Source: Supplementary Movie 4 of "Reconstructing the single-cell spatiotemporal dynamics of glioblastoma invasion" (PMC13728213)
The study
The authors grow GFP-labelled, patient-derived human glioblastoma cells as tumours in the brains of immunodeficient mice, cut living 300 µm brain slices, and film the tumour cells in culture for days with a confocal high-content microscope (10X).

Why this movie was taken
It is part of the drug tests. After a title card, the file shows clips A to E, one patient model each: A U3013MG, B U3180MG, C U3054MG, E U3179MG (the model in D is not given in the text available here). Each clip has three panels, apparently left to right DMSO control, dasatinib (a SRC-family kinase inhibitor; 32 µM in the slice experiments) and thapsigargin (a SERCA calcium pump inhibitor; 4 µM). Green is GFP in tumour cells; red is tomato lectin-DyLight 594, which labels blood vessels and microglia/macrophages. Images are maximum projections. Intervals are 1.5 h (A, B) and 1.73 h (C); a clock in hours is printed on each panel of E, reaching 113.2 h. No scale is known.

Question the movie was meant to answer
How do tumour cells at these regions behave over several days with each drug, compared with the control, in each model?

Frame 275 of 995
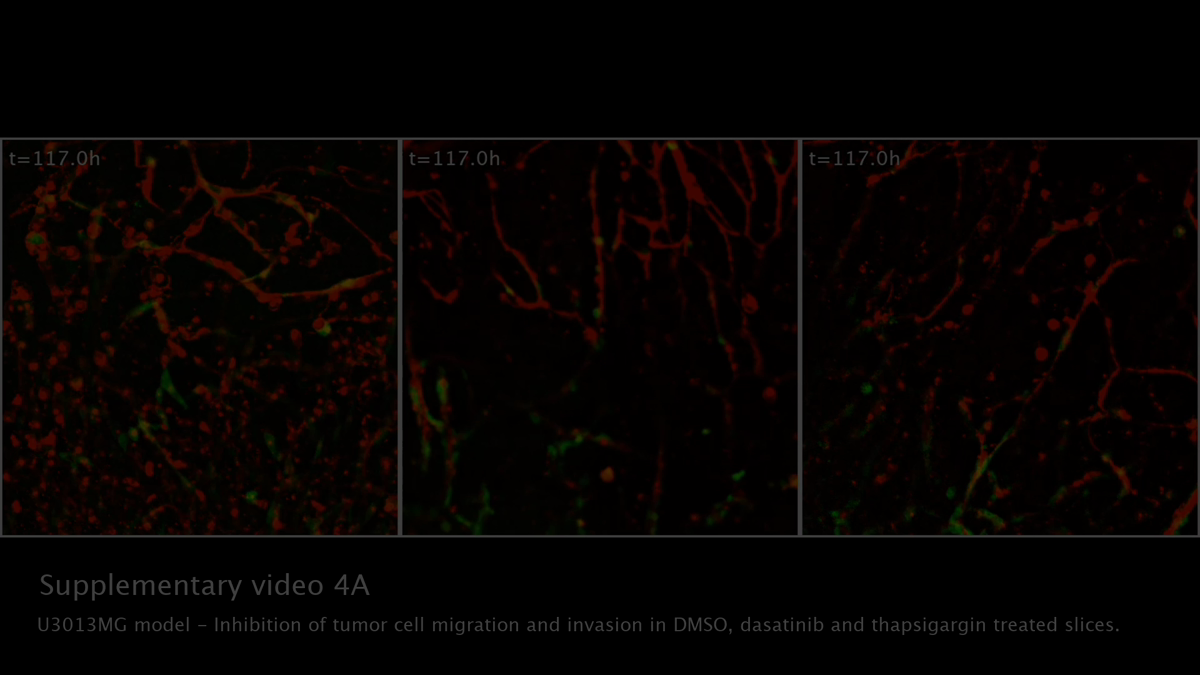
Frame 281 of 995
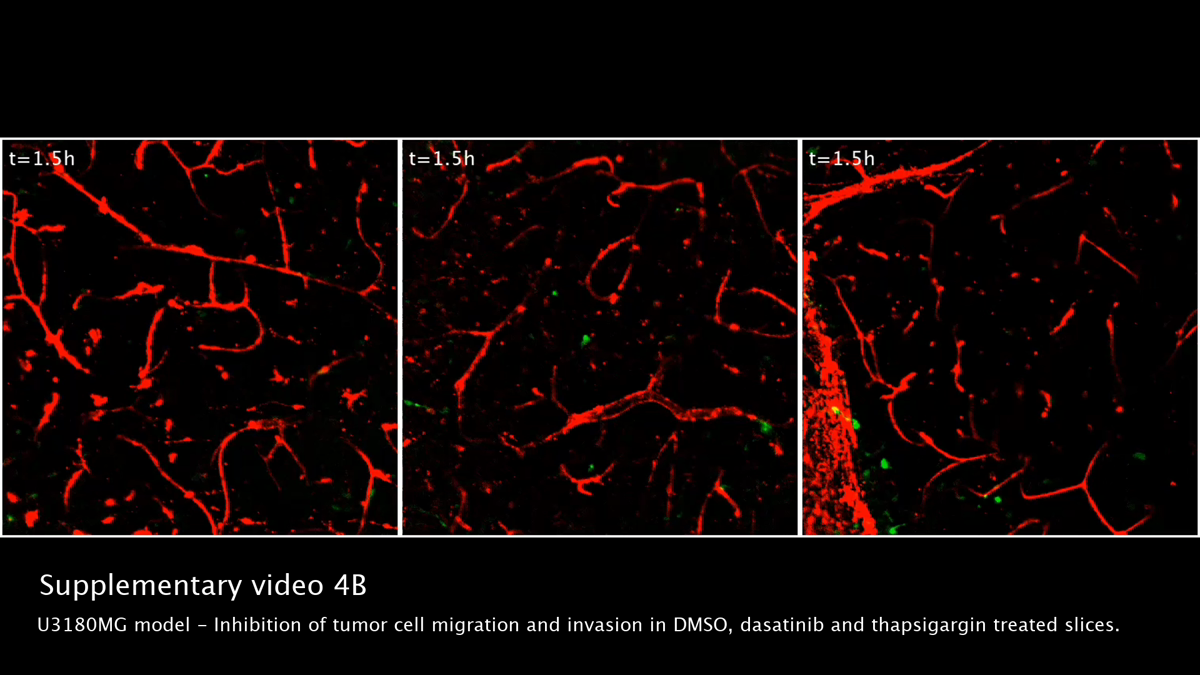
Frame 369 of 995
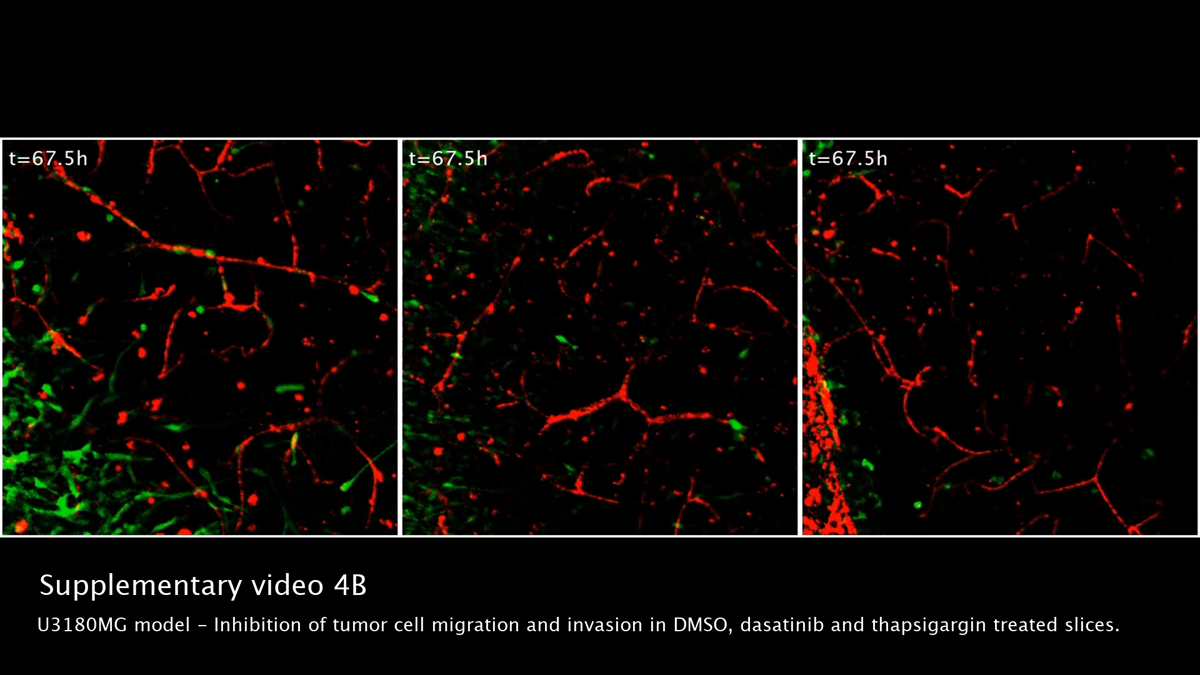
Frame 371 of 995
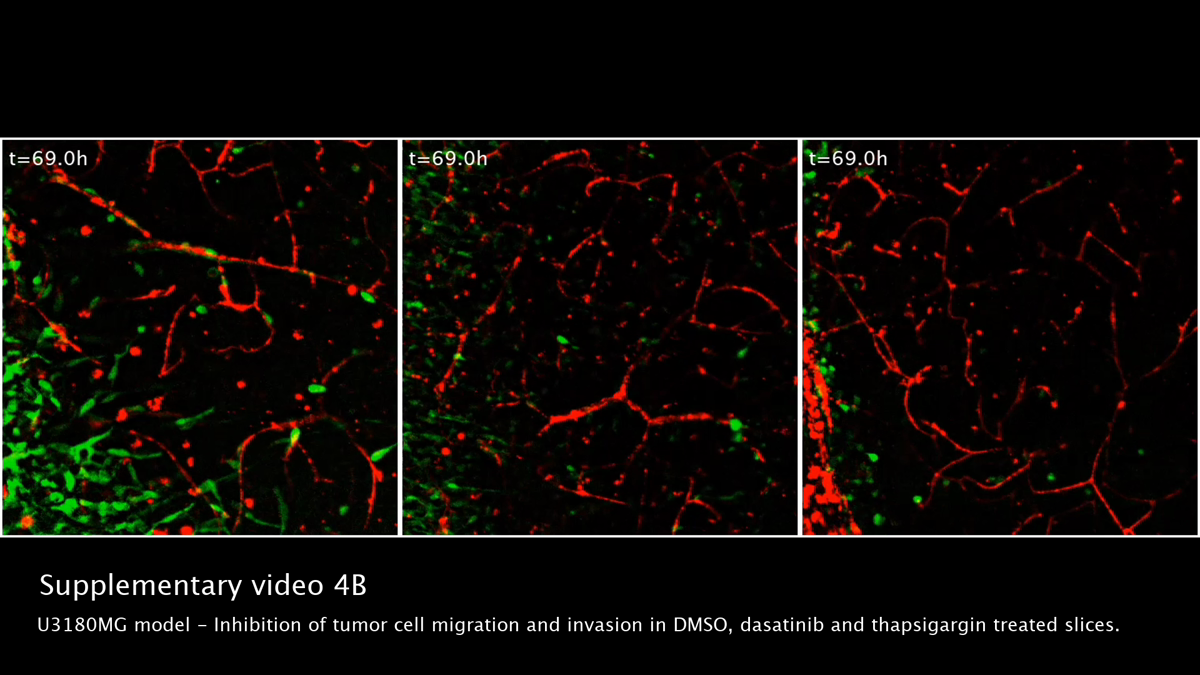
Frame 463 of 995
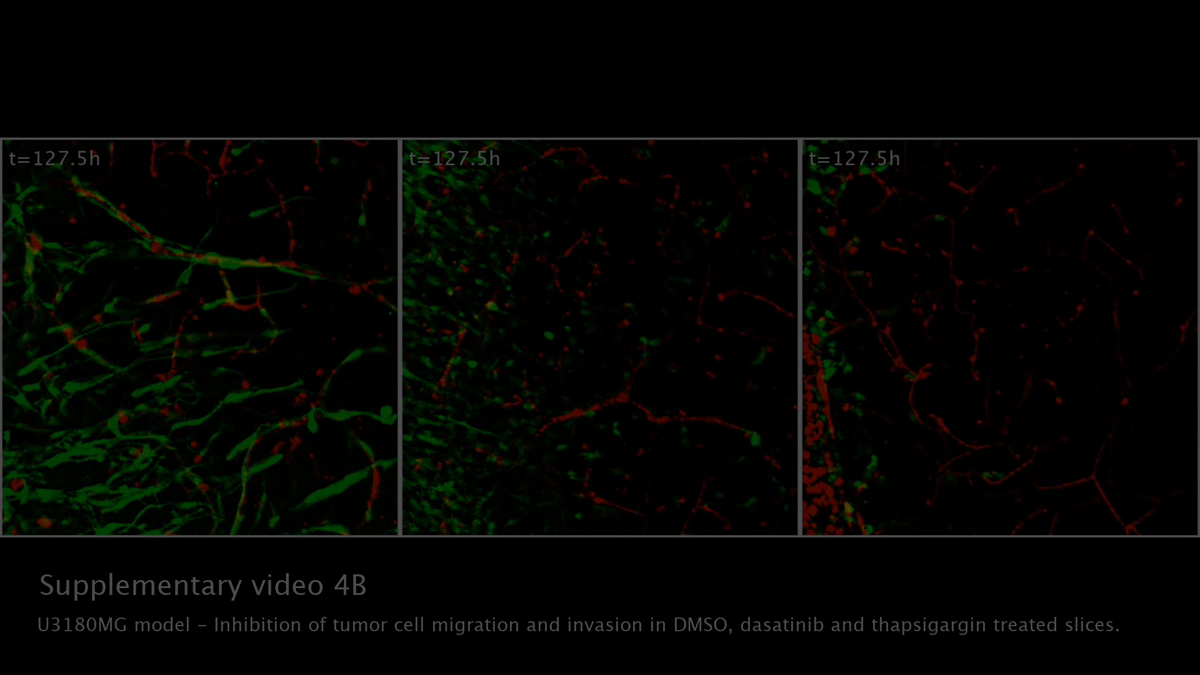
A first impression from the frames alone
Tumour cells retrace the course of a vessel whose lectin label has largely broken up ('ghost vessel' track). Seen: at 1.5 h a thick lectin-positive branched vessel runs along this flank. By 46.5-67.5 h only pieces of it remain. By 88.5-127.5 h GFP-positive strands lie along nearly the same course, with several strands meeting at a focus near its old branch point. Known: when endothelium regresses, the basement membrane sleeve can outlast it. Inference: tumour cells may read the leftover matrix rather than living endothelium, so vessel decay in slices need not remove the track. Alternatives are that the vessel is still there but has lost its lectin label, or that the general stream crosses this line by chance.

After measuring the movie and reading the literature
Tumour cells follow a dimmed, still-visible blood vessel
In one brain slice, glioblastoma cells came to lie along a blood vessel near the tumour, but most of that vessel was still labelled, only dimmer, when they arrived, and the few vessel pieces that really lost their label drew no clear excess of cells.

The deciding test, matrix and endothelial staining of this slice, does not exist here, so an empty sleeve can be neither shown nor excluded. What can be tested is whether the vessel had lost its label before tumour cells reached it. It mostly had not.

In the untreated U3180MG slice a branched vessel lies along the flank nearest the tumour at 1.5 h, and by 88-126 h tumour strands lie over its course. After correcting tissue drift, late GFP covers 97% of the upper limb and middle piece, against 64% and 53% for shifted copies (p=0.057, 0.016); rotated copies give p=0.024 and <0.001. Strand direction, however, matches neither piece better than chance (p=0.12, 0.26), so guidance by this particular vessel is likely rather than proven.

The merged display hides dim red. Stretched, the vessel can be traced at 49-61 h. Lectin was still present one step before GFP arrived on 103 of 110 upper-limb pixels and 51 of 61 middle-piece pixels, well above displaced copies. Short gaps do occur at 31-50 h. A brightness step at frames 369-371 makes later strands look more sudden.

Across the field, kept vessel carries excess GFP (62% vs 38%) and lost vessel does not (p=0.20-0.67; rotation p=0.18). This comparison is thin: 8 lost segments, of which 4 exceed their null mean and 2 reach p<0.05, against 52 and 5 of 72 kept segments. Power is about 62%. Those two lost segments are not on the flank vessel.

Fading occurs in all three panels and does not correlate with tumour density, although the densest third retains less (67% vs 82-84%). Its cause is untested.

Three of three measured U3180MG clips in other movies show ordinary vessel following; mid-movie label loss is too rare there to test ghosts. Some end-dim segments in Movies 1F and 3E do carry GFP, but they still had lectin mid-movie.

The source paper reports U3180MG cells on vascular routes without significant vessel loss, shows this same field at 0 and 100 h in Supplementary Fig. 12A, and shows cells on lectin-positive vessels at day 6 (Supplementary Fig. 2). Growth on non-perfused vessels is known for carcinoma cells (PMC2689678). What is left as new is small: in one slice, cells also lie along vessel whose lectin has become weak.

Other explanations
1) Empty basement-membrane sleeve guides cells. For: sleeves can outlast endothelium; carcinoma cells grow on non-perfused vessels (PMC2689678); 2 of 8 lost segments are individually enriched; segments dim at the end in Movies 1F and 3E carry GFP (59% vs 21%, 43% vs 17%, contrast<35; 76% vs 26%, p=0.02, at <20 in 1F). Against: nearly all of those still had lectin at mid-movie, so cells may have settled first or hidden the label; order not measured there. In 4B the lost class shows no pooled excess. The needed test, collagen IV or laminin with CD31 on this slice, cannot be run here. About 7%.
2) Chance crossing by the dense stream. For: upper limb only p=0.057 by shift; strand direction p=0.12 and 0.26; side loop p=0.20. Against: rotation p=0.024 and <0.001. About 13% for the flank vessel.
3) Display artefact. Clipped red and the brightness step explain the 'broken vessel' impression, not the overlap itself.

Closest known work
Nearest: the source paper itself, PMC13728213 (opened by keyword): same cells following vessels. Left as new: only that cells also lie along strongly dimmed lectin.
PMC2689678 (opened): metastatic carcinoma cells adhere to vascular basement membrane, on dead sections and non-perfused vessels; same idea, different tumour, with matrix tests.
PMC6818150 (opened): U251 glioma cells follow isolectin-labelled vessels in mouse slices; no vessel loss.
PMC6863948 (opened): empty collagen IV sleeves persist in cornea but are not reused by endothelium; no tumour cells.
PMC7012982 (opened): review; co-opted glioma vessels can regress after cells arrive.

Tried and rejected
Whole-frame translation: drift is non-rigid, so chained optical flow used. Hand-trace nulls for GFP: p swings 0.00-0.20 between late frames on the upper limb and stays 0.00-0.16 on the middle piece. Raw green before arrival: mostly red bleed, subtracted. Late red on the upper limb (92% by registration): not trusted, since a lectin-bright body and GFP overlap it; hand trace gives 14-46. My earlier statement that strands visibly run along the upper limb across the stream: withdrawn after the direction test (p=0.12). My earlier statement that fading is general rather than local: softened (densest third 67% vs 82-84%). First replication script gave no output; smaller version ran. Movie 6 U3013MG panel gave only marginal vessel enrichment (p about 0.05).

